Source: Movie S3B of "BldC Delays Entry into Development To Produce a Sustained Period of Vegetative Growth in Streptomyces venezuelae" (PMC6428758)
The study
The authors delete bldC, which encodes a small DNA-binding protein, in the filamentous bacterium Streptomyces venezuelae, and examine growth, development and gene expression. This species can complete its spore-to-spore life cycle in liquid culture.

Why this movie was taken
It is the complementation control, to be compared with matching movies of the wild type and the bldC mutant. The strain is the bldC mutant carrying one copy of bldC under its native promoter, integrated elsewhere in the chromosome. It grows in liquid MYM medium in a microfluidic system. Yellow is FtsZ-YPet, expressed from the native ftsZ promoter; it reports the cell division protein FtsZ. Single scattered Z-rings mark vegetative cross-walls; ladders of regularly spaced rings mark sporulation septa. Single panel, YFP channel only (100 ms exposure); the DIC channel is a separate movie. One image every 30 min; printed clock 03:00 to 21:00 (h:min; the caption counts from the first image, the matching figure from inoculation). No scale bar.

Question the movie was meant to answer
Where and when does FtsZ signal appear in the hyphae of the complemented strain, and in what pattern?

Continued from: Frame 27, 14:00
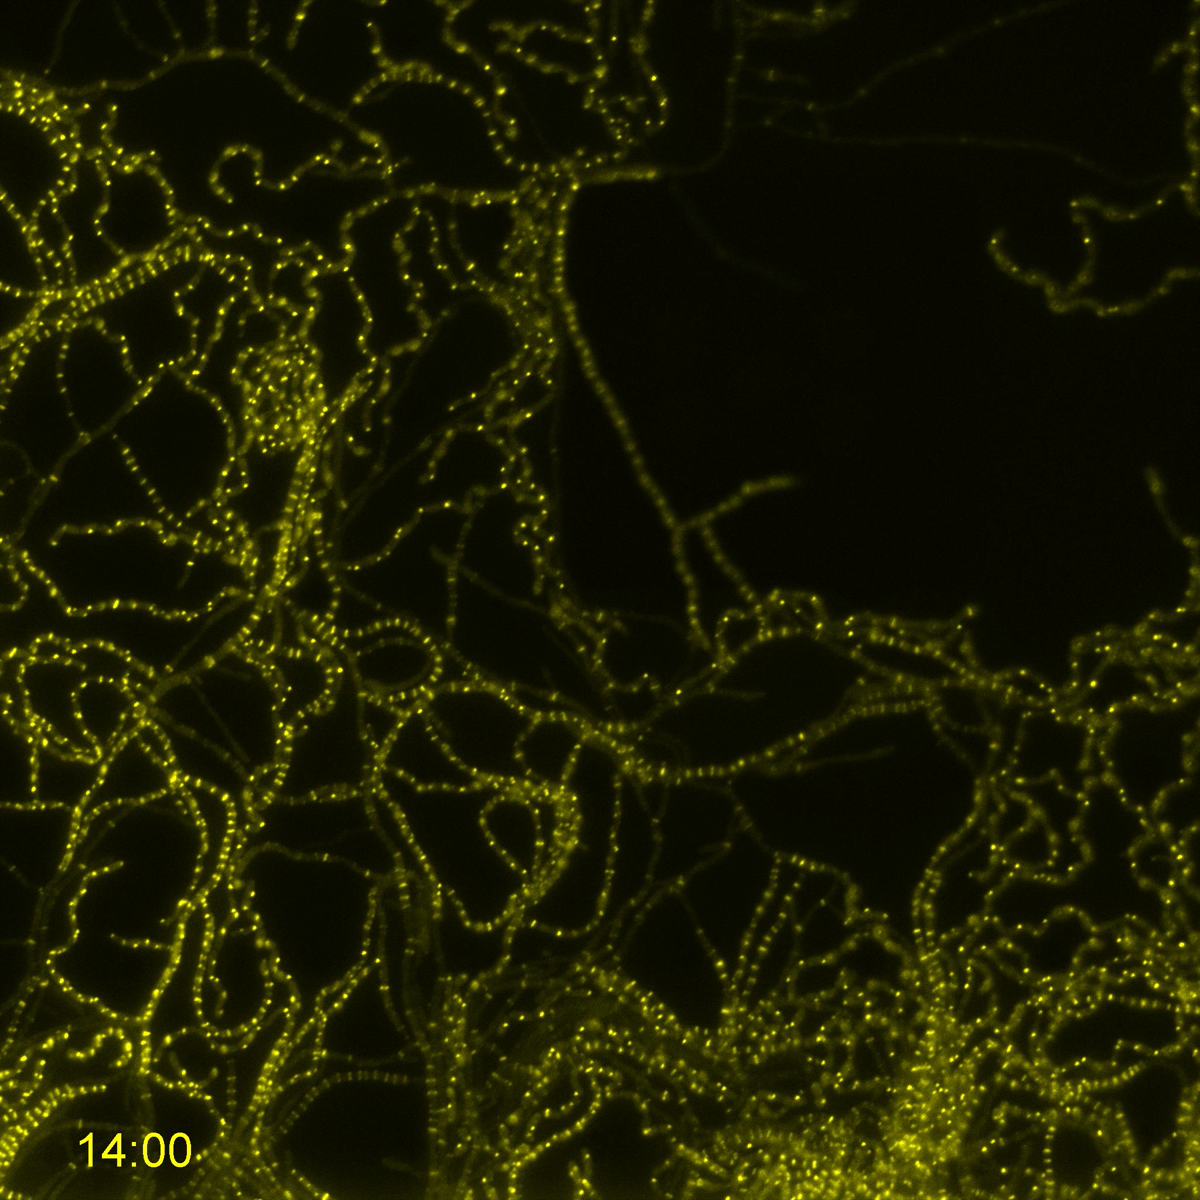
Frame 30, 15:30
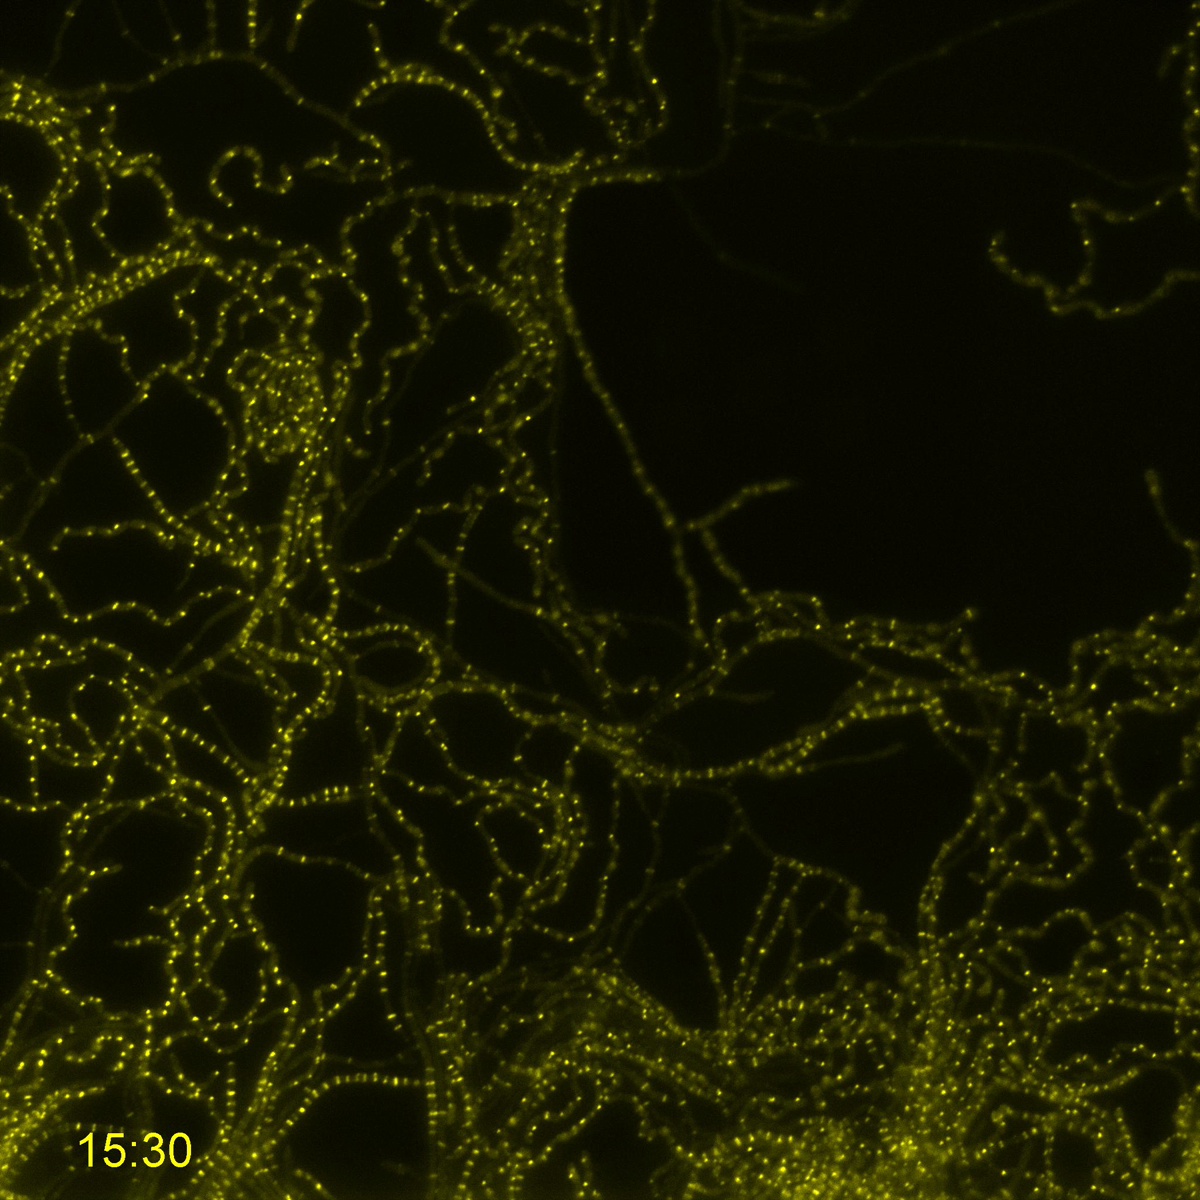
The complemented strain is finishing septation across most of its mycelium, with each hypha still on its own schedule. The long paired hyphae below the coil carry broad FtsZ-YPet bands and run fairly smoothly at 14:00. They turn wavy by 14:30 and zigzag with compact dots by 15:30, and the V-shaped hypha beside them follows by 15:00. The matching DIC movie shows smooth hyphae turning into strings of rods hinged at their joints in this period, so septa are closing and sister compartments snapping apart. At 14:30 the remaining dots often lie within rods, which suggests septa that finish later than their neighbours.

FtsZ-YPet also dims between the dots and in many early chains, which suggests FtsZ is released and then degraded or no longer replaced; bleaching could add to this. The dots remain in order, so whole chains have not cleared.

Stragglers still enter the programme: a faint hypha left of the main bundle gains a sharp ladder by 15:00, and the arched hypha near the lower edge sharpens its bands. A few ladder-free tips still advance, by only about one ring spacing per hour, so vegetative growth is nearly over here.

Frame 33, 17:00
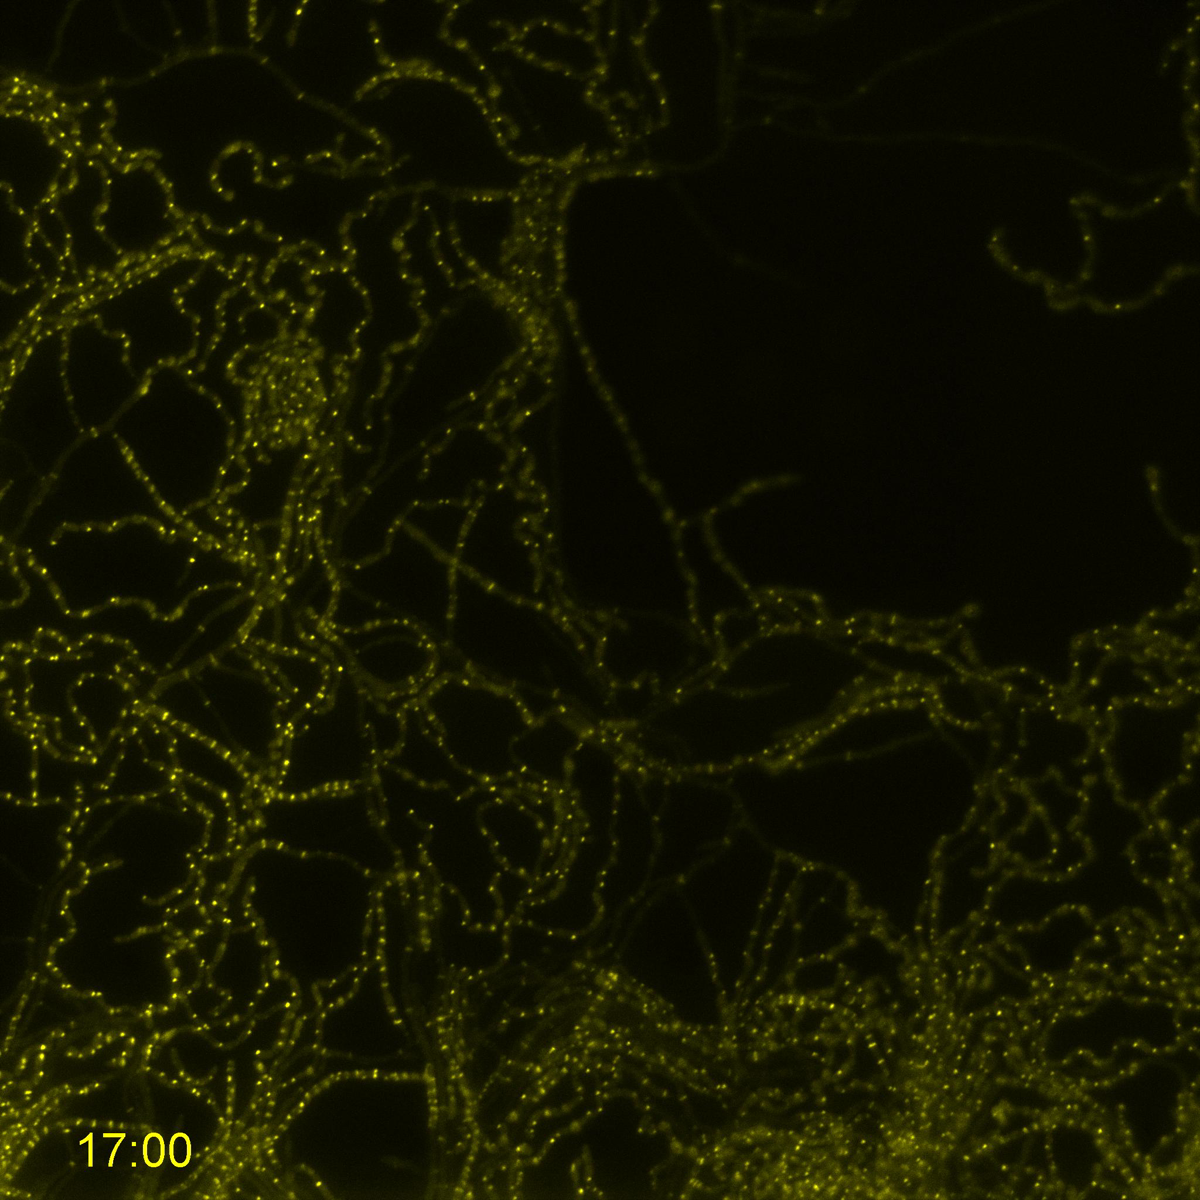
The complemented strain is moving from constricting its Z-rings to dismantling them, with growth left only in a few slow tips. FtsZ-YPet keeps fading across most of the mycelium, and the field total is now about half its 12:30 peak. In the small loop below the coil, ordered bands at 15:30 give way to weak dots on a diffuse background. The coil and the chains beside the empty area also keep fewer bright dots. Closing septa probably release FtsZ, which is then degraded and not replaced as ftsZ expression falls. Bleaching may add to the general dimming, but local loss of bands over remaining diffuse signal points to disassembly.

Clearance is uneven, as commitment was: a short straight hypha below the coil still holds sharp bands, while wavy neighbours carry compact dots. One plain branch right of the coil brightens and gains a few foci while its tip still creeps forward, as does a plain tip below the empty area. These hyphae are still growing, so the brightening one may be a late straggler, but it has no clear ladder. Most chains hold their shape; in the matching DIC movie they are already rows of short, separated-looking rods.

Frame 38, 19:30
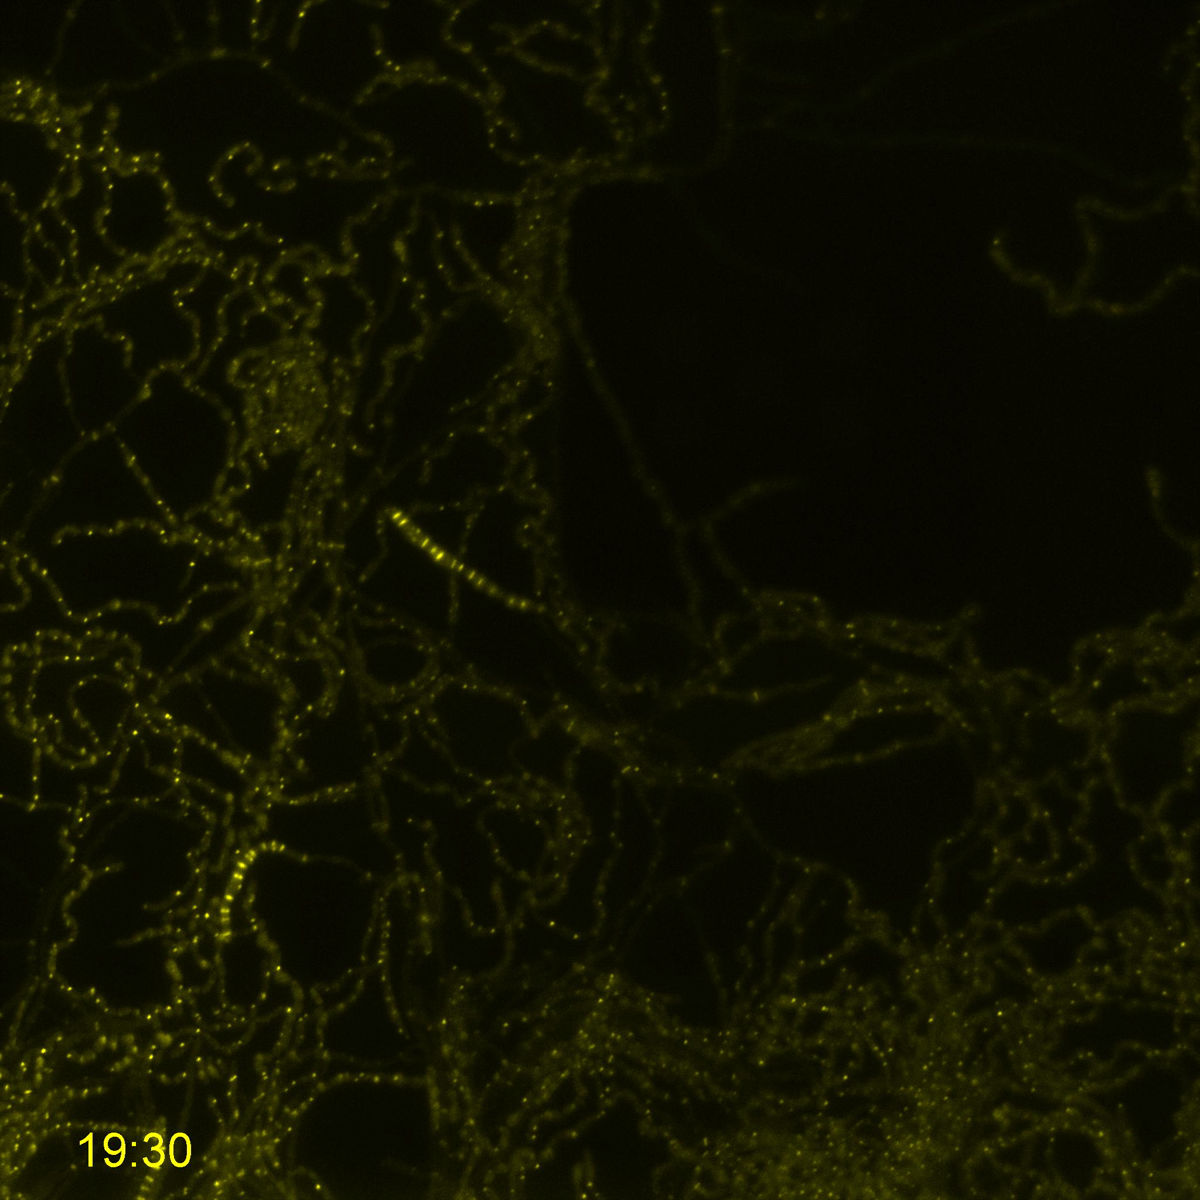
Most of the mycelium is past dividing, while two late compartments only now enter sporulation septation. FtsZ-YPet keeps fading in older chains. The branch bordering the empty area shows few foci over a weak glow, but these frames are softer in focus than earlier ones, so the blurring cannot be read as dismantled rings. In the matching DIC movie that branch is also still a smooth, undivided filament, so its ladder has lost signal without visible division.

The plain branch right of the coil, which I suspected was a straggler, slowly extends until about 18:30. Its FtsZ-YPet rises only moderately before an even row of rings appears at about 18:00, then nearly doubles by 19:30 as the ladder sharpens. A curved hypha lower in the mycelium follows: a diffuse glow at 17:30, faint bands by 18:30 and bright rings by 19:30. Some FtsZ therefore accumulates first, but most arrives as the ladder assembles. Commitment is still set compartment by compartment; both ladders stop short of dim, continuous hypha. Such new brightness shows that some compartments still make FtsZ, although bleaching may deepen the fading elsewhere.

A bundle below the empty area splays at one end, and the plain tip beside it keeps extending and holds a lone bright focus, probably a vegetative cross-wall.

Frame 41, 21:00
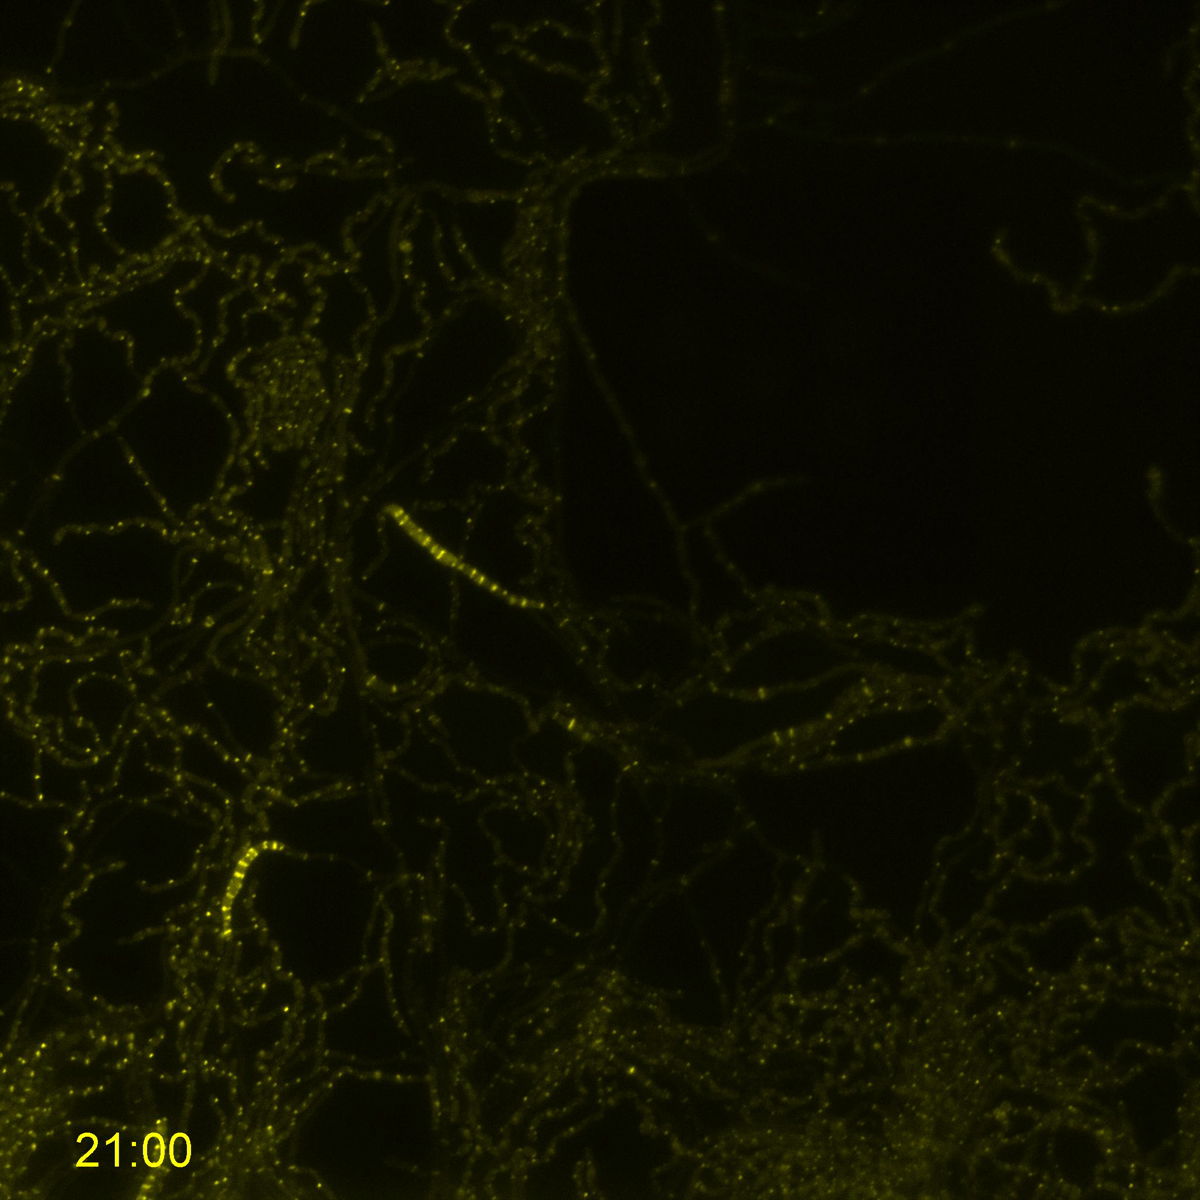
The complemented strain ends the movie with most of its chains past division and two late compartments still building septation machinery. In the older chains FtsZ-YPet leaves small, weak dots, many still in order, and the field total is about a third of its 12:30 peak. The last frame is sharper than those just before it, and dots come back into view in many chains and in the branch bordering the empty area, so the near-clearance seen at 19:30 was partly blur. Disassembly is advanced but incomplete, or some dots are remnants at closed septa; bleaching may add to the fading.

The branch right of the coil gains signal between its rings as well as in them, so FtsZ is probably still being made there. The curved hypha keeps its broad bands. Neither has turned wavy or dot-like, so constriction is not evident. Foci that brighten in the bundle below the empty area are more likely better focus than new stragglers.

Overall, scattered rings gave way to widespread ladders from about 08:00, as in the matching wild-type movie. The matching DIC movie shows the outcome: many chains are short, rounded compartments, some lying loose from their neighbours, while the arched upper hypha and the branch bordering the empty area remain undivided.

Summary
*Streptomyces venezuelae* grows as branching hyphae with few cross-walls, then divides many compartments into spores at once. FtsZ forms the ring that guides each septum in both phases. At 03:00 the young hyphae carried faint, mostly diffuse FtsZ-YPet. Until about 07:30 tips extended, branches emerged, and FtsZ formed mainly single rings, some lasting only an hour or two. Faint ladders appeared by 08:00 and were bright in several hyphae by 08:30. Compartments then committed at different times, with laddered tips nearly stopping while plain branches kept extending. The earliest hyphae turned wavy and dot-like by 10:30, and in the matching DIC movie they were already rods hinged end to end; other hyphae parted by 12:00. Total signal peaked at about 12:30, halved by about 17:00 and was about a third at 21:00, consistent with ring disassembly and loss of FtsZ, although bleaching may contribute. At 21:00 weak dots remained, and two late compartments held bright ladders. In DIC many chains were by then rounded compartments, some loose, while a few hyphae stayed undivided.

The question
The movie answers clearly for FtsZ pattern and timing in this field. FtsZ is faint at 03:00 and forms scattered, transient rings well behind growing tips from about 03:30 to 07:30. Ladders begin about 08:00, fill branches and older trunks by 09:30, and are widespread at 11:30. They are mostly compact dots at 15:30 and mostly faded at 21:00. The matching movies support complementation: the wild type also makes only scattered rings at first, with ladders from about 09:00 on the same printed clock, whereas the bldC mutant already carries several bright rings per short hypha at 01:00 to 05:00. The complemented field starts from larger germlings and peaks earlier than the wild type (12:30 against 16:30); with one field per strain, this difference cannot be assigned to the strain. Because the clock's zero is described in two ways, absolute times are less certain than the order.

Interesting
1. Neighbouring compartments commit up to about 10 hours apart, with abrupt borders; two form ladders only at about 18:00 to 18:30, one of them a branch whose tip was still extending slowly. The asynchrony is clear. Cross-walls might keep regulator levels separate, which is moderately likely: without SepX, hyphae lack cross-walls and ladders form throughout the mycelium (PMC8748795). A membrane dye with a reporter for a sporulation regulator such as WhiA or WhiB could test whether borders coincide with walls.

2. Hyphae turn wavy as bands shrink to dots, even one with a free end, and some part and curl. DIC shows rods angled at their joints, with many remaining dots inside rods, so FtsZ seems to leave a septum before it opens, and septa in one chain finish at different times. Hinged snapping of sister spores, known in this species (PMC4999543), is the likely cause. Imaging every few seconds with a membrane dye and FtsZ-YPet would test whether each bend follows ring loss at that septum.

3. The late branch right of the coil gains some FtsZ before its ladder appears, but most of its signal arrives as and after the rings form. A threshold for assembly is possible; I am less sure of it, since the branch bordering the empty area, which lies on a square pad of the chip, held uneven foci before its apparent diffuse phase. That branch formed regular foci and lost most of their signal without visible division by 21:00, so a ladder may not always lead to spores. Inducible ftsZ and a promoter reporter, measured per compartment with DIC, could test both.

